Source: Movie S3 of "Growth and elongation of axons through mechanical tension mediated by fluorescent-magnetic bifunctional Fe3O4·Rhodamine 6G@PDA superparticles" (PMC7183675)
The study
The authors made superparamagnetic Fe3O4·Rhodamine 6G particles coated with polydopamine (FMSPs), gave them to cultured rat PC12 cells (a neuron-like line) and primary rat dorsal root ganglion neurons, and studied their uptake, location and release, and what they do to the cells in a magnetic field.

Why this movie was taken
It belongs to the work on where the particles are inside the cells. Cells loaded with FMSPs were filmed by time-lapse confocal microscopy. Green is FMSP fluorescence; grey is the transmitted-light image. The cells are probably PC12; the caption does not say. A magnet is not mentioned for this movie. The large "4" and straight outlines are probably marks on a gridded culture dish. The dashed white circles were added by the authors and are not explained here; in another figure white circles mark growth cones. One panel, 143 frames; frame interval not stated. Scale bar 100 µm.

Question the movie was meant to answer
Where in the cells and their processes are the particles, and does their position change over time?

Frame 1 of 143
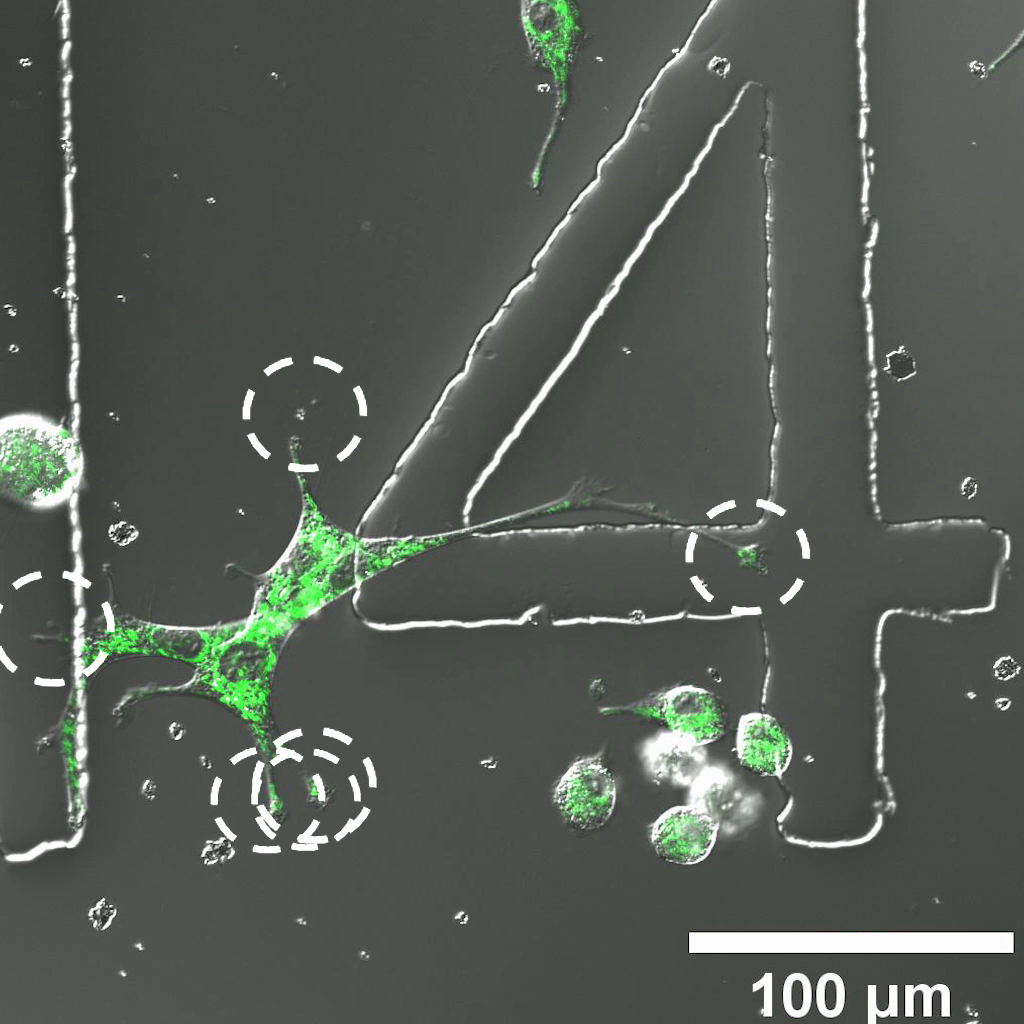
These neuron-like cells, probably PC12, have taken up FMSPs and now carry them through their cytoplasm. PC12 cells can grow neurites, each led by a growth cone, a motile tip where actin pushes the membrane forward and microtubules bring in material. In other cells, particles of this kind usually enter by endocytosis and end up in endosomes and lysosomes, which kinesin and dynein carry along microtubules. FMSP fluorescence could therefore report vesicle traffic, though no organelle marker confirms that here. The movie asks whether particles reach the neurite tips and whether they move.

At the start, uptake is already well advanced. A clump of several flattened, touching cells holds dense granular FMSP signal around dark oval nuclei, which appear largely free of particles, as expected for vesicle-bound cargo. The signal extends into the broad neurite bases and thins out along the slender shafts. The longest neurite, more than 100 µm from the clump, has little signal along its shaft but a distinct cluster in its splayed tip, and two tips below the clump also hold particles. Particles have probably been carried there and retained, but one frame cannot show transport. Most of the circles enclose tips, so they probably mark growth cones. Nearby rounded cells are loaded too, so uptake does not require long neurites.

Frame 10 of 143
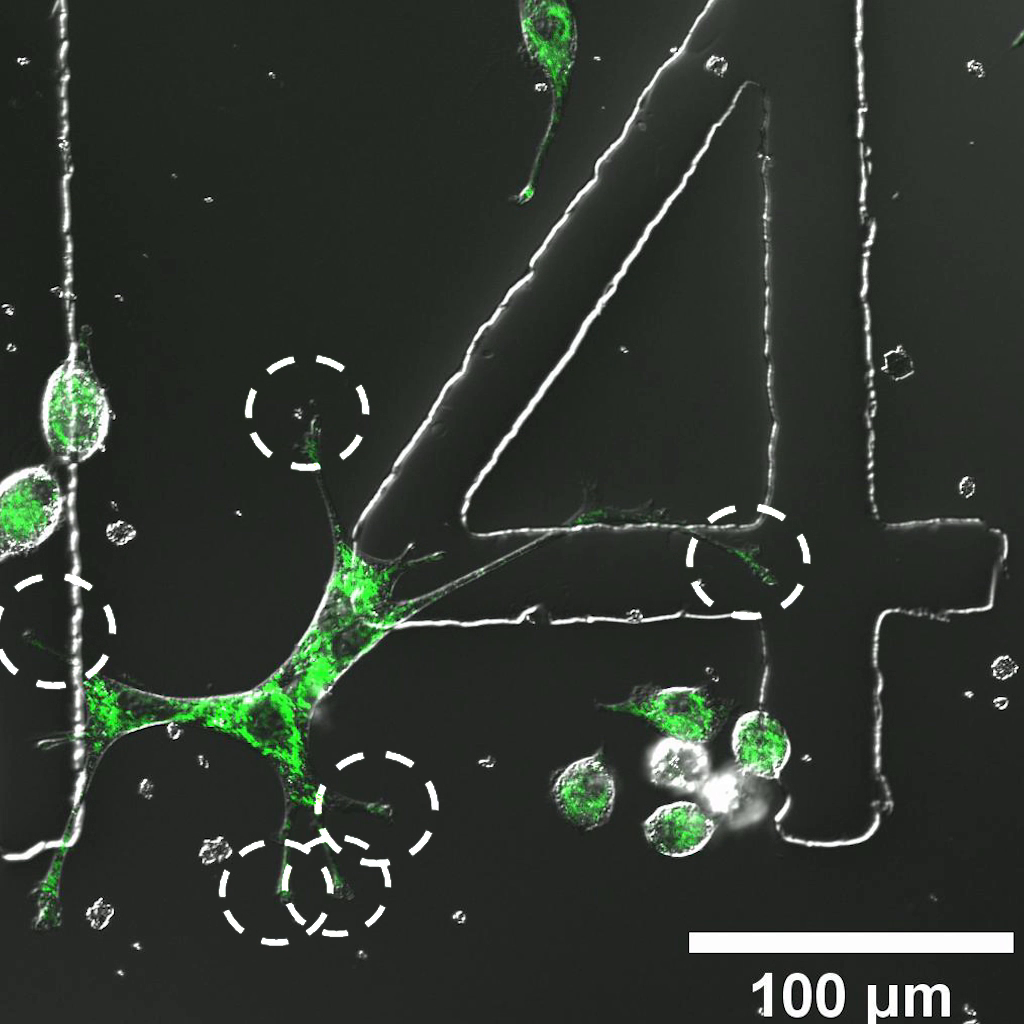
The loaded cells keep moving, growing and dividing, and the particles go with them. The bright rounded cell beside the clump was probably in mitosis, not simply a cell without neurites as I implied: it splits in two by frame 5, and both daughters carry FMSPs. Vesicle-bound cargo would be shared out this way, diluting the load per cell. The daughters then become less rounded, and one puts out a short process.

In the clump, the cell bodies shift roughly 15 µm while the upper neurite's tip stays nearly in place, so its shaft lengthens and thins, probably under tension from the adherent growth cone. The tips below the clump advance and the circles follow them, supporting the growth-cone reading. Particles remain in these tips. In the long neurite, the compact tip cluster spreads into a streak, and a patch along the shaft brightens. Local rearrangement or vesicle transport could explain this; individual particles cannot be followed.

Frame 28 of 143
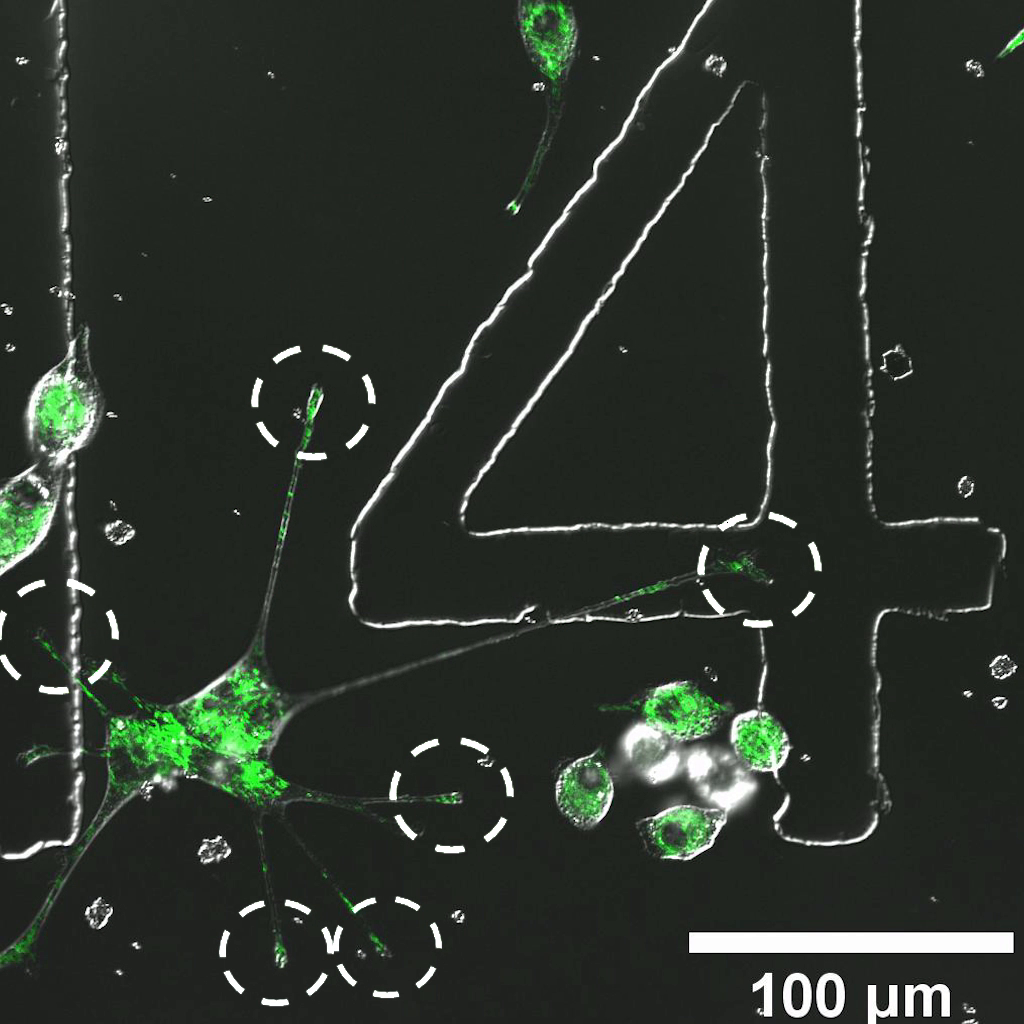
The clump is pulling itself together while its growth cones hold or advance, so its neurites are now longer and thinner. The upper cell bodies move almost 50 µm toward their neighbours, mostly by frame 19, probably through actomyosin contraction and cell-cell adhesion. The upper growth cone stays nearly fixed, and its shaft roughly doubles in length; the three growth cones below the clump each advance about 20 µm.

The long neurite supports the tension reading: its shaft was bent around a side attachment bearing small protrusions, then straightens by frame 28 as that attachment apparently gives way while the tip holds. The particle patch there shifts with the shaft, so that displacement need not be motor-driven transport.

FMSPs remain concentrated in the cell bodies, but the upper shaft now carries discrete spots and its tip is brighter. That fits outward vesicle delivery, although stretching or a focus change could also reveal particles already there.

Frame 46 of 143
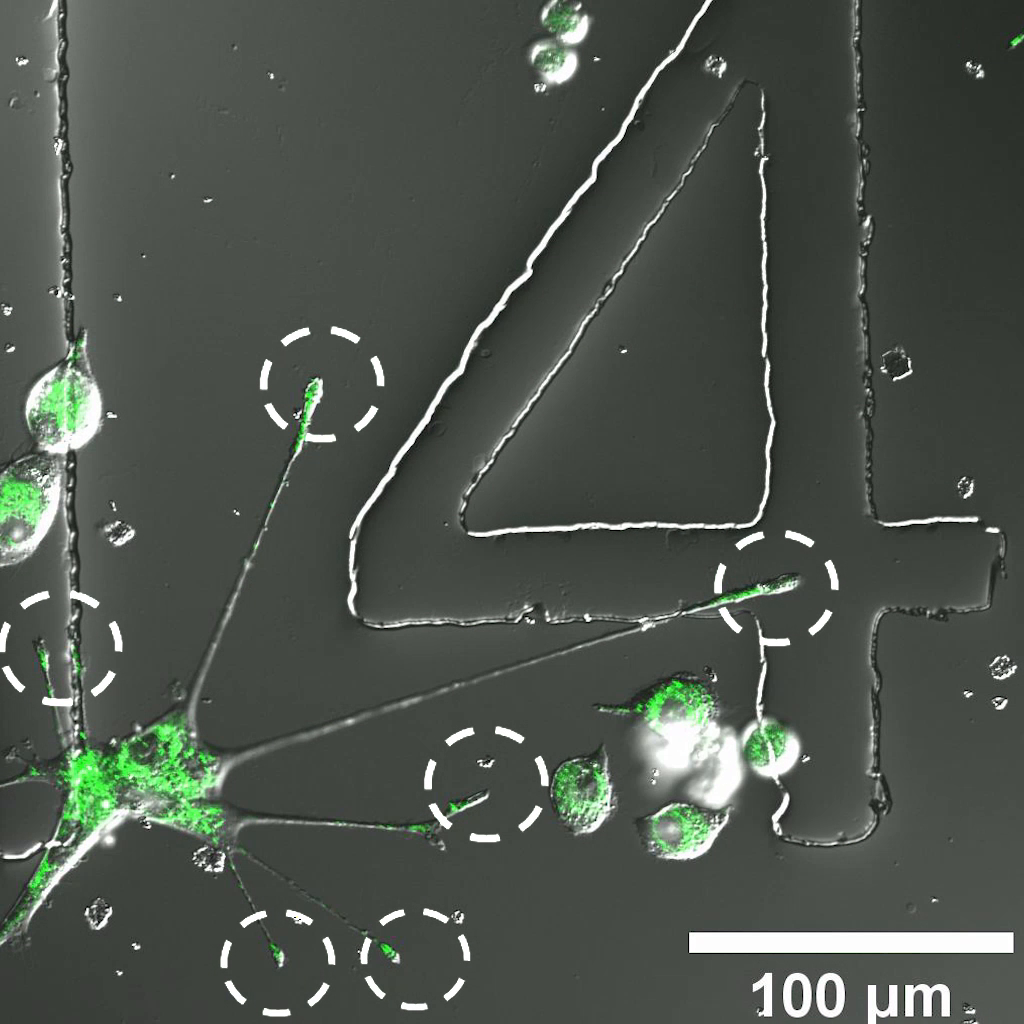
The clump is now travelling as a unit toward the thick process at its lower left. Its cell bodies move about 25 µm and that process fills with FMSPs, so the process is probably the dominant anchor for contraction. The opposite neurites pay out as thinner, straighter shafts. The upper and two lower tips barely move, while the long neurite's splayed tip narrows and advances about 10 µm and the right neurite forks as it extends.

FMSPs travel outward against this retreat. In the upper shaft, spots step 10–25 µm toward the tip within a few frames (39–46), while an FMSP-free bulge on the same shaft moves about 14 µm the other way, keeping pace with the receding cell body. Dragging and shaft sliding would move both together, so kinesin-driven transport is likely. The long neurite's shaft patch is also replaced by signal next to its tip, but with no landmark there, sliding remains possible.

The separate cell at the top empties its process to a thin strand, rounds into a single ball by frame 44 and splits into two loaded daughters at frame 46. A dividing process-bearing cell fits PC12, not postmitotic neurons.

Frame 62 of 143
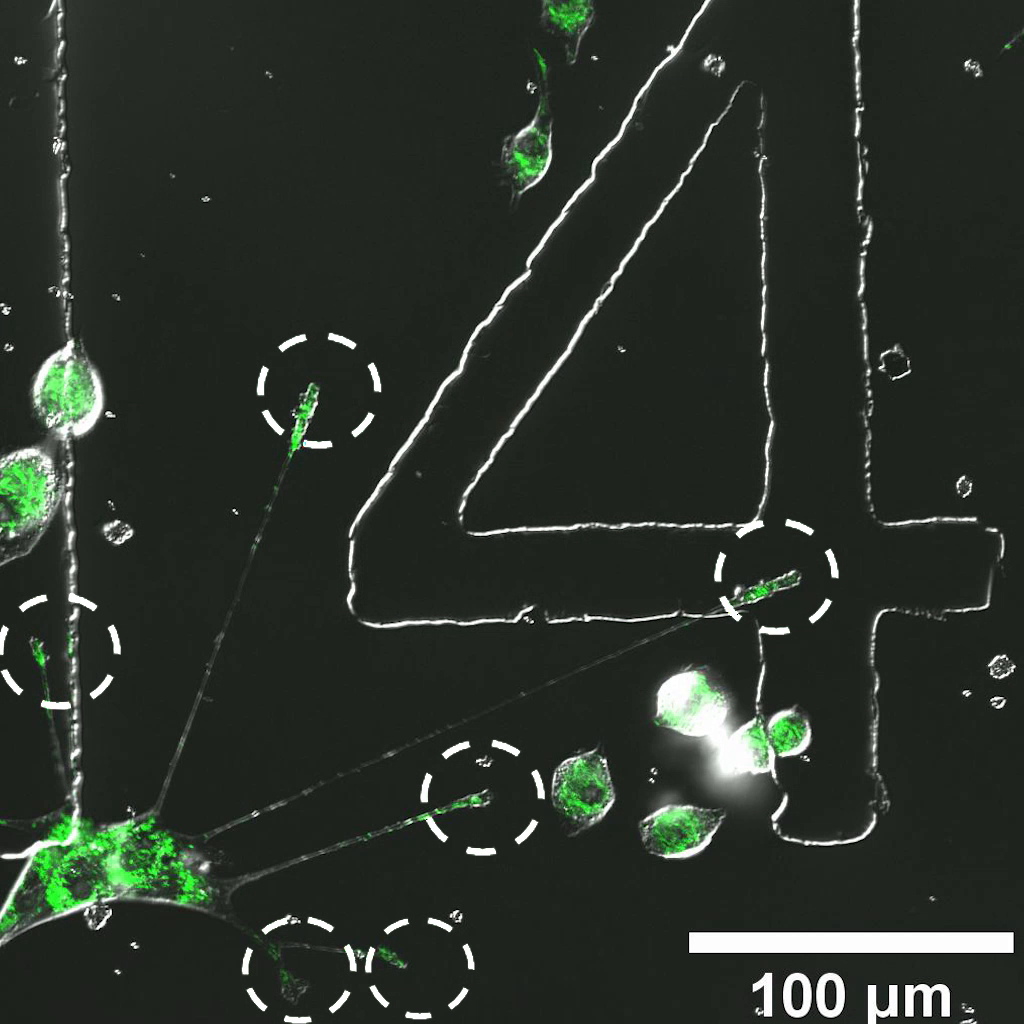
The clump keeps hauling itself toward its thick anchoring process, moving almost 30 µm at a fairly steady pace, while the upper and long neurites' growth cones hold. Its trailing shafts lengthen and thin, although the darker transmitted image exaggerates how faint they look. The clump's free edge bows into a smooth arc, as expected for contractile membrane strung between adhesions.

FMSPs move both ways along the upper shaft. One spot drifts inward until about frame 54, as the base recedes, then turns and travels roughly 15 µm outward by frame 62 while the base still recedes, which points to motors rather than drag. The right neurite loses its fork and straightens, and its particles, previously about 15 µm behind the tip, now reach into it; here shaft sliding would suffice. Below the clump, two neurites now meet near the first tip, probably by zippering; that tip dims, while the other stays loaded.

A rounded loaded cell at the edge of the rounded group divides at frame 48, and both daughters carry FMSPs. One upper daughter extends a process, then its cell body moves along it by about 30 µm, leaving FMSPs in a trailing process.

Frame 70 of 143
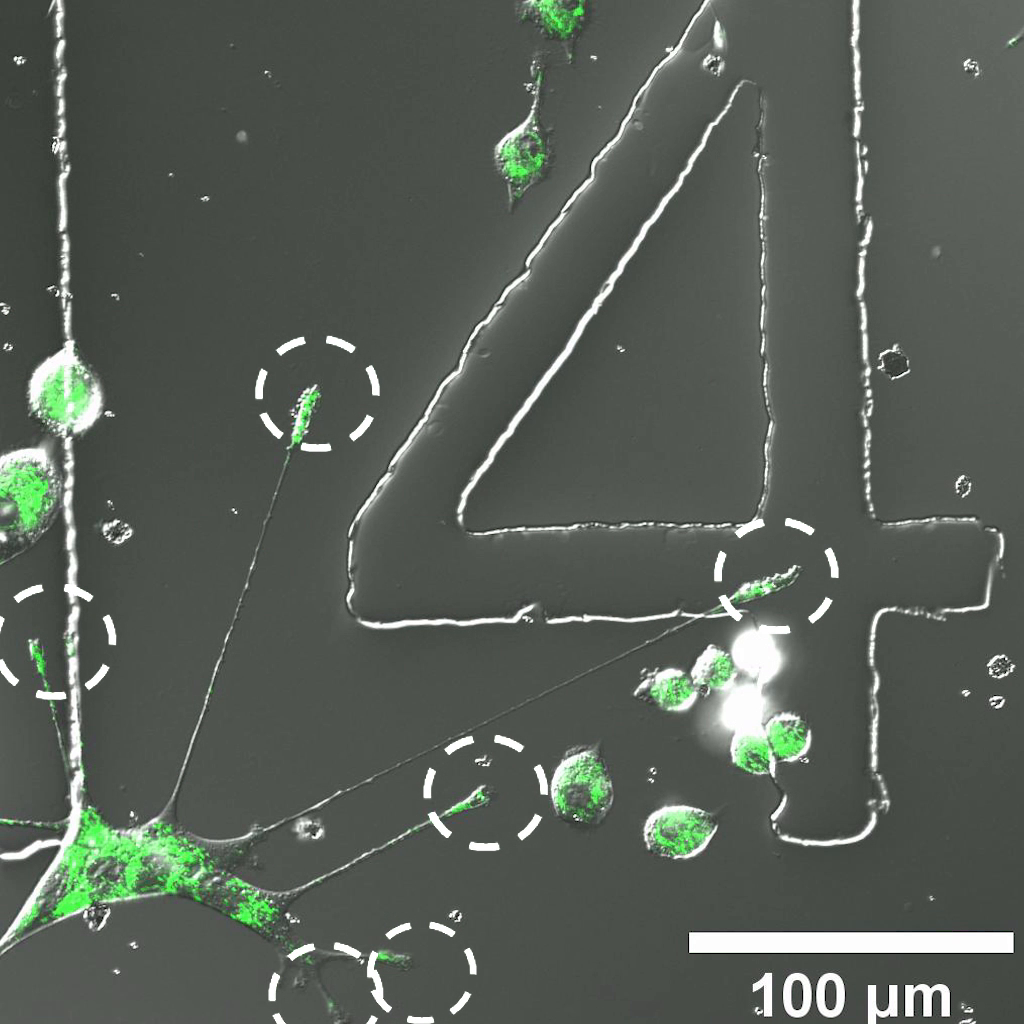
The clump has stopped retreating as a unit, and part of it now moves back toward its trailing neurites. An FMSP-loaded cell or lobe advances about 15 µm into the corner where the right and lower neurites leave, while the thick process opposite stays taut. The bases of the long and right neurites shift outward while their growth cones hold, so their free shafts shorten. The balance of pull has probably tipped toward these anchored neurites, although active spreading would look similar. Bulk FMSPs travel with this cytoplasm.

Separate FMSP spots travel along the upper shaft as well. One leaves the base and moves about 18 µm outward between frames 64 and 70; another covers about 14 µm toward the tip by frame 66. The neurite's base and a bulge midway along the shaft stay nearly still meanwhile, so the shaft is not sliding and kinesin-driven vesicle transport is likely. The held growth cones stay loaded.

Beside the long neurite's tip, a loaded cell that had rounded up becomes two smaller, adjacent ones between frames 67 and 68, both carrying FMSPs, so it has very probably divided. The upper daughter's trailing process thins and loses most of its signal, probably as its contents are drawn back.

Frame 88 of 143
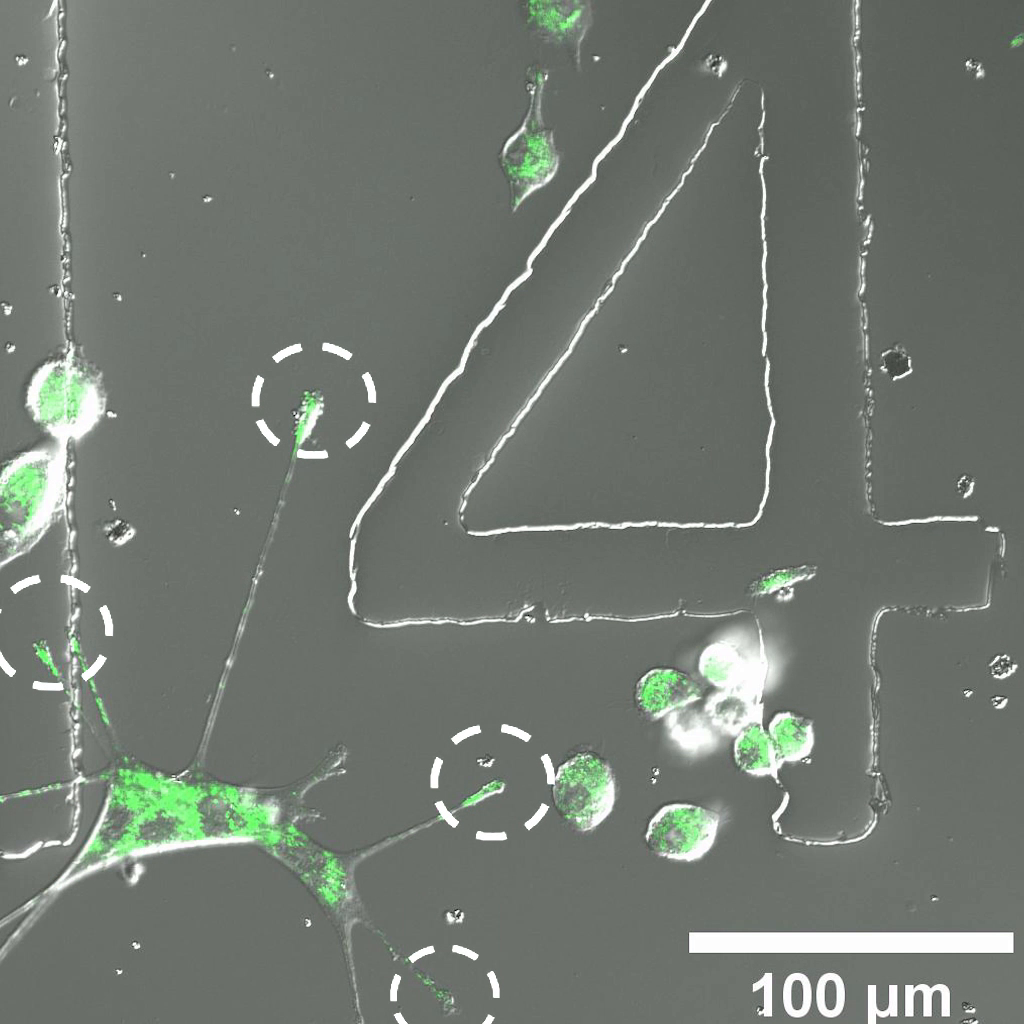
The clump's longest neurite collapses. Between frames 72 and 73 its shaft shrinks to a fine thread that still runs to the tip and can be followed to about frame 84, then no more. Tension has probably pulled the cytoplasm apart inside the membrane before the membrane itself gave way. The FMSP-loaded tip moves several micrometres away from the clump and stays loaded, so its particles are probably cut off from the cell body by the collapse. The proximal stump draws back into a fringe already protruding at the neurite's base, which by frame 76 is a splayed, growth cone-like ending almost free of FMSPs, so a protrusive tip can form without them.

The cell bodies still move roughly 20 µm toward the remaining upper and right neurites, while the thick process thins. Losing one puller did not stop this, which weakens my tension-balance explanation and favours active migration.

The FMSP spot in the upper shaft moves another 15 µm outward by frame 76, then pauses, as motor cargo often does. FMSPs also increase along the inner of two neurites at the clump's upper left, consistent with outward transport. The lower tip advances about 15 µm as its cluster disperses into spots.

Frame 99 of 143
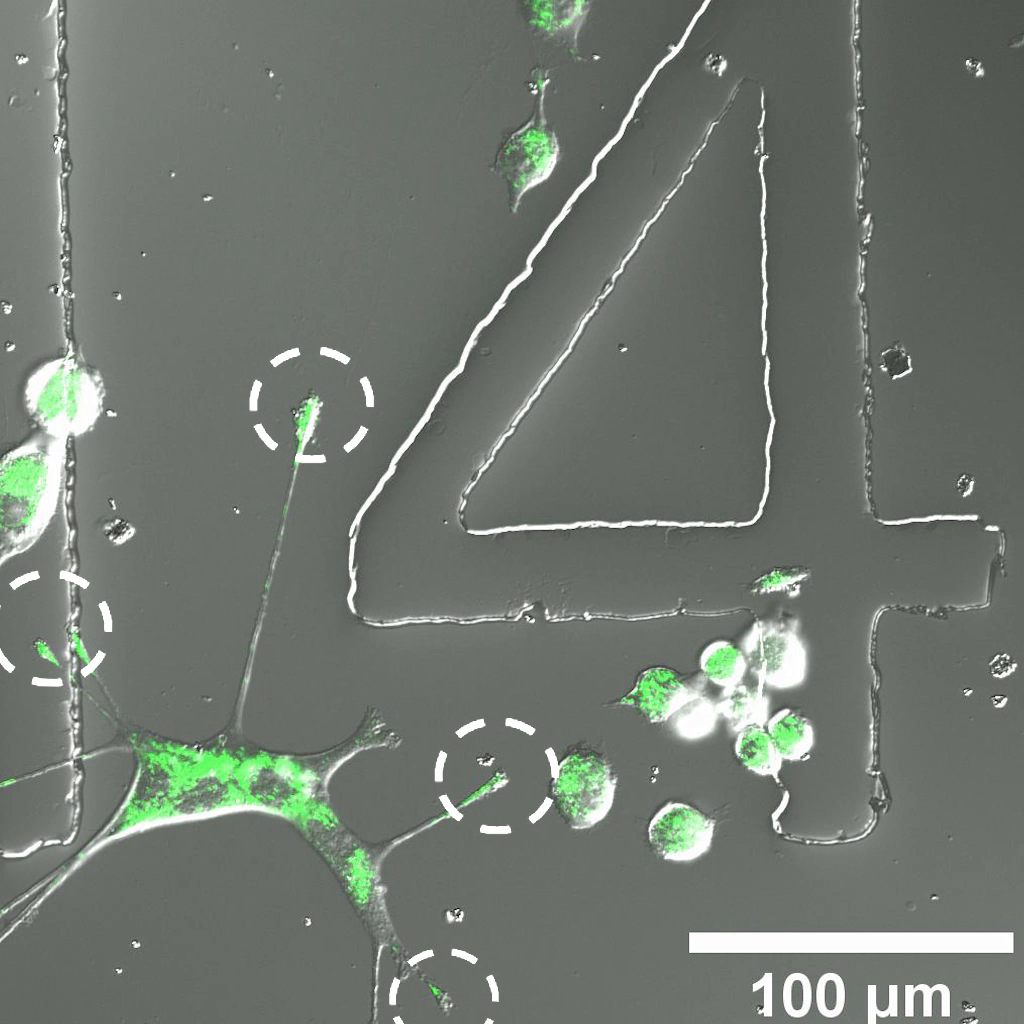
The clump keeps migrating toward its upper and right sides, and FMSPs collect at the ends of several neurites. The upper neurite's base moves about 15 µm while its growth cone holds, so the shaft shortens. The splayed stump advances almost 20 µm with very few particles, so protrusion continues without an FMSP store, supporting active migration.

The inner upper-left neurite starts lined with FMSP spots, then its shaft clears as a cluster brightens at its end, mostly by frame 95. The signal along shaft and end together changes little while the middle of it shifts about 8 µm outward, and the loaded tip beside it does not brighten, so redistribution along the neurite explains this better than return to the cell body or refocusing. The cell bodies are moving away, so they are not pushing this cargo.

The upper shaft carries traffic in both directions at once. One spot travels about 15 µm inward (frames 94–99) and another about 10 µm outward (94–97), while a spot between them stays put. The base is moving toward the tip, so shaft drag cannot explain the inward run; dynein and kinesin are the likely motors. The lower tip's dispersed spots regather into a compact cluster.

A loaded cell in the rounded group extends a short, FMSP-bearing process.

